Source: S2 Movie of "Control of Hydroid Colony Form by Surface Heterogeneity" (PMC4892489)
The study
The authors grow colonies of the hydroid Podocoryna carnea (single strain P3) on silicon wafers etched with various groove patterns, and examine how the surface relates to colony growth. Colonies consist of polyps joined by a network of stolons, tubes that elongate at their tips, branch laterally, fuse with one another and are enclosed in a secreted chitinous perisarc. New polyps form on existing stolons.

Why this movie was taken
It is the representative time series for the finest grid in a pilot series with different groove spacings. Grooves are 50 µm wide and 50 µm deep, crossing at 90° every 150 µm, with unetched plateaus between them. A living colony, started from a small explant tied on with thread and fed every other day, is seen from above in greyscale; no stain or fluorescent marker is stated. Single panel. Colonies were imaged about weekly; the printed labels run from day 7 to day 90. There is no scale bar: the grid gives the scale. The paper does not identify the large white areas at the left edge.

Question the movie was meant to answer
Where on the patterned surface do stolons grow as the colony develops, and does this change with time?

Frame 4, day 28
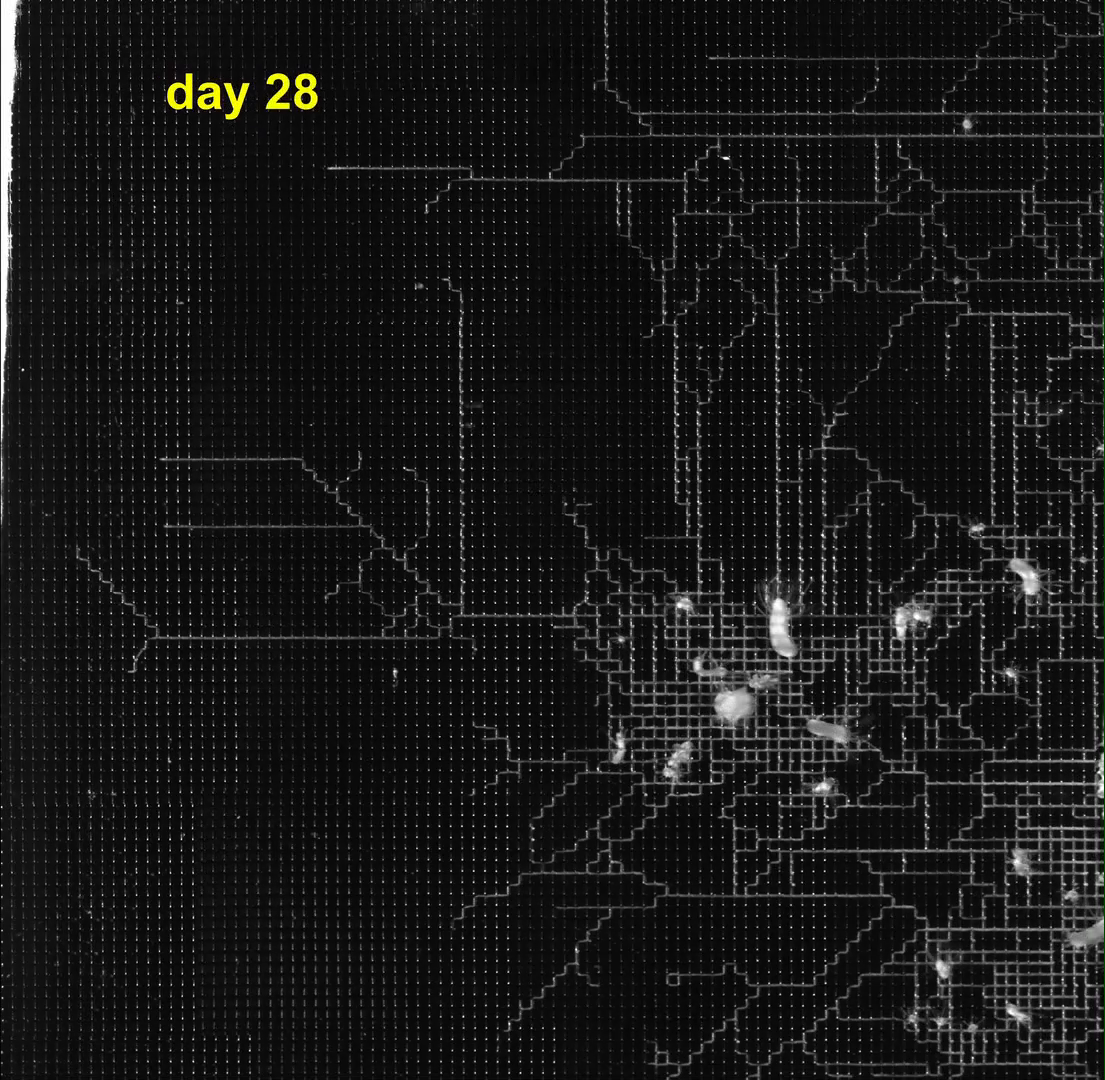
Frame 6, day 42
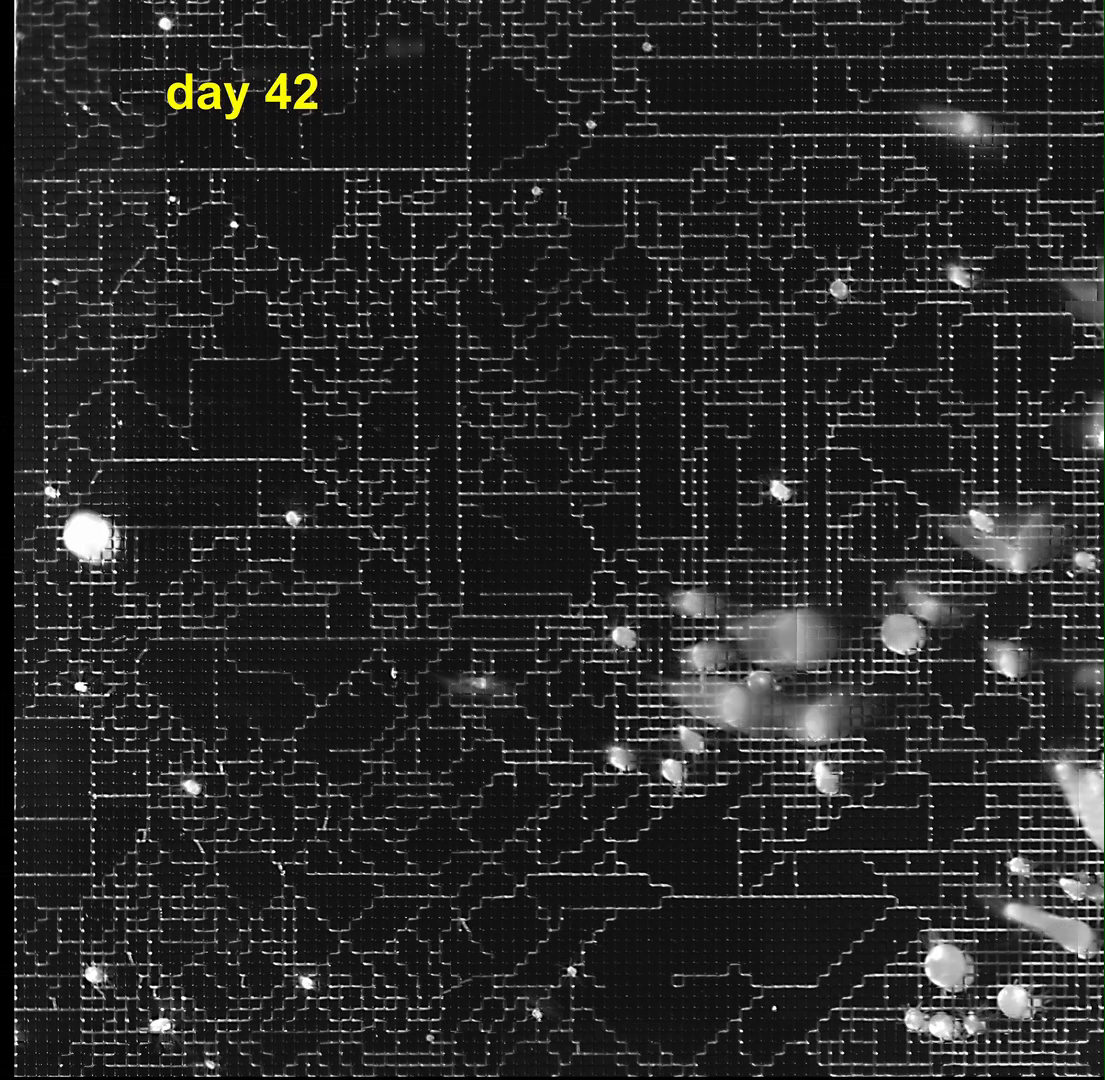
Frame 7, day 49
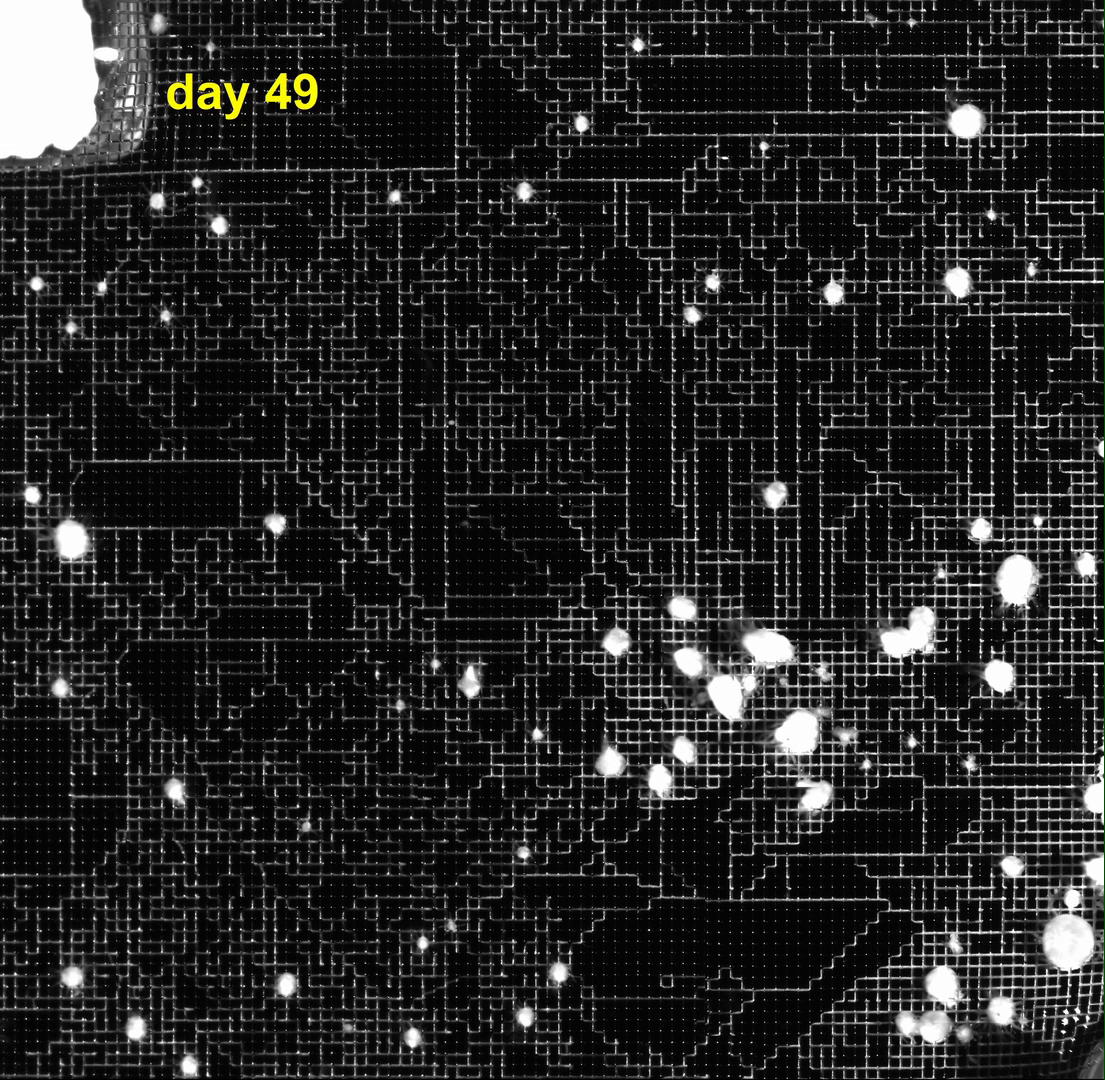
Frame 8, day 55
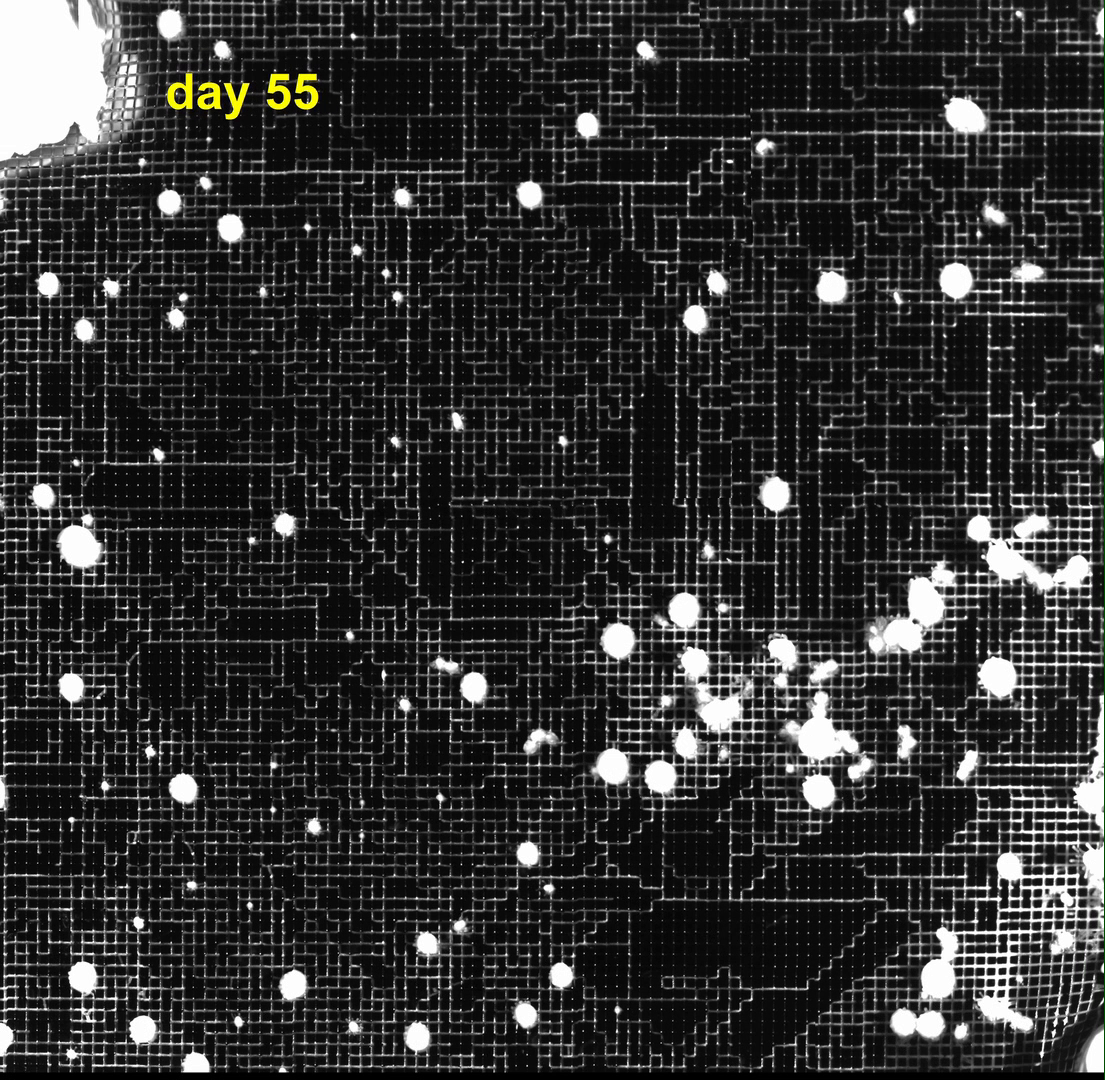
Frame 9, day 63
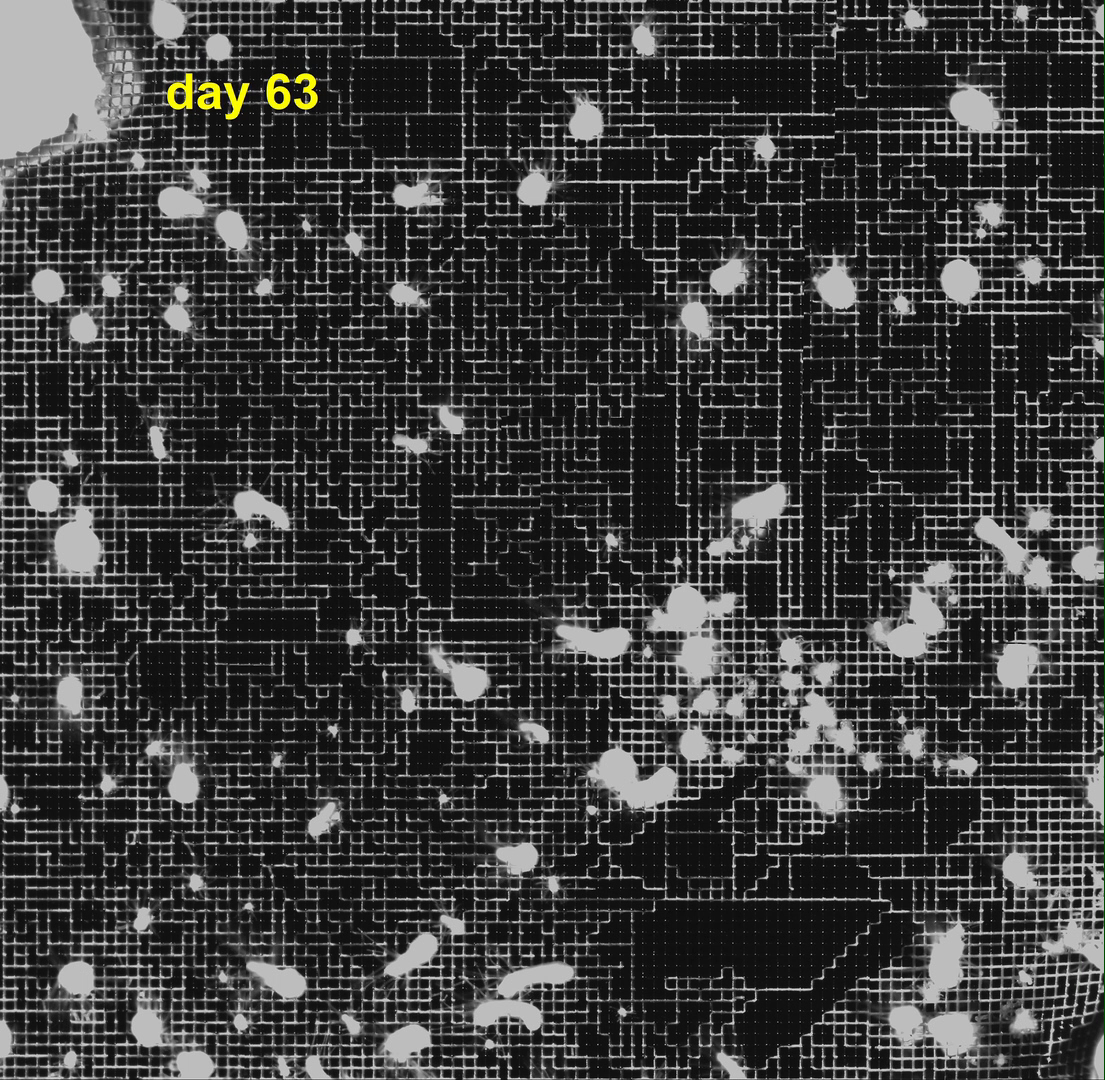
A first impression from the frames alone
A free stolon tip appears arrested for about two months in open grooves. The side branch in the pocket keeps the same shape and end point from about day 28, and clearly from day 42, to day 90. It neither extends, branches nor fuses, although empty grooves surround it. Stolons elsewhere colonise most of the outlying field over the same period. Established knowledge: stolon tips are the sites of elongation. Inference: this tip became dormant or sealed and stayed in place, or only empty perisarc remains. The first would be long tip dormancy, the second local tissue loss hidden by the persistent sheath.

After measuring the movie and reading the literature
Supposed stalled stolon tip is a closed loop
The stolon end that seemed frozen for two months is really a small closed ring, finished between day 14 and day 21 and later joined to neighbouring stolons, and the source paper already pictures it.

The reader saw a stolon branch in the bare pocket whose end seemed not to move from about day 28 to day 90, and suggested tip dormancy or an empty sheath. The test this needs, a tissue or viability stain, cannot be run on a greyscale movie. The geometry can be tested, and only half of the observation survives.

The outer end does not advance: three groove segments beyond it stay at bare-pocket level in 10 of 10 frames from day 21 to day 90. But there is no free tip. The end is a closed square round one plateau; on day 21 all four sides read 66-129 against a bare-groove maximum of 22. The branch was growing on days 7-14, unchanged on days 21-42, and joined by a new stolon along all six segments of the next groove by day 55, with rungs and later a polyp. Two loop sides are weak on days 35-42, though above background, and the day 49 frame is spoiled by a tile seam. So dormancy of a tip is not supported; an empty sheath during days 21-42 cannot be fully excluded.

The explanation is ordinary self-fusion. The paper says tips only rarely close onto themselves and cites two instances in Fig 7C; this loop is there and again in Fig 11I. Idle and slightly retracting tips are known in this species (PMC4567339).

One remainder is not in the text or figures I opened. On day 14 this loop was half built: the stolon had detoured round three sides and gone on two cells, and the fourth side was a short stub rooted at the parent corner. The gap beside the far corner is darker than any of 71 other pixels on the same stolon or 327 pixels on three others. By day 21 the square was closed and the two-cell end was gone. A second small loop, probably the authors' other instance, had two zig-zag sides on day 7 and all four on day 14; how it closed fell between frames. Thus the loop used to picture a tip closing onto itself was, in this one case, apparently closed by a side branch. Growth direction is inferred from a gap and a taper in a single weekly frame, other loops were not counted, and the proposed wall-attachment mechanism is untested.

Tips also shorten by eye in S1; S3 is too coarse; a colony-wide count of retractions failed through mis-registration. The finding as handed in is mostly a misreading of a published structure.

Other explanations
1. Dormant or sealed free tip for two months. For: outer limit fixed days 21-90 (10 of 10 frames). Against: 4 of 4 loop sides present, and the branch is joined by new stolons by day 55. About 3%.
2. Empty perisarc after local tissue loss. For: perisarc survives tissue removal (paper's KOH preparation). Against: later rungs join it, and the lost stub left no visible sheath. Not testable for days 21-42 without a tissue stain. About 10%.
3. Hidden continuation in a groove. Against: the 3 bordering edges stay at null level. About 2%.
4. Stitching artefact. For: a real seam on day 49, and seams are common in this movie. Against: dot lattice is continuous around the loop on days 14 and 21, and the closed square is seen in later frames and in two figures. About 3%.

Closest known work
PMC4892489 (source, opened): nearest. Same loop, same colony, shown closed and described as a tip closing onto itself. Left as new: only the half-built day-14 state and the later joining.
PMC4567339 (opened, passages): same species; most stolons idle, and some tips retract slightly 5-6 days after one polyp is fed. So idling and retraction are known. Differs: days rather than weeks, no etched grid.
PMC4659590 (opened, passages): same strain P3; tip pulsation, and retraction under latrunculin. Differs: drug-induced, short time scale.
PMC3743812 (listed in a check, not opened): several stolons anastomosing at one polyp.

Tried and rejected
Colony-wide count of lost edges (5, 20, 36, 17, 12 per interval) rejected: many flagged losses are visibly occupied stolons, so no retraction rate is claimed. Two further tips near the pocket look shorter from day 14 to 21, by eye only. First null of a check rejected as contaminated. For the second loop the day-21 and day-28 null maxima (54, 39) are high because of bright groove dots, so its day-21 bottom side (48) does not exceed the null on its own; the day 7 and day 14 values do separate. Six of ten searches used; none turned up a study of loop closure by side branch with tip withdrawal, which is weak evidence of absence.

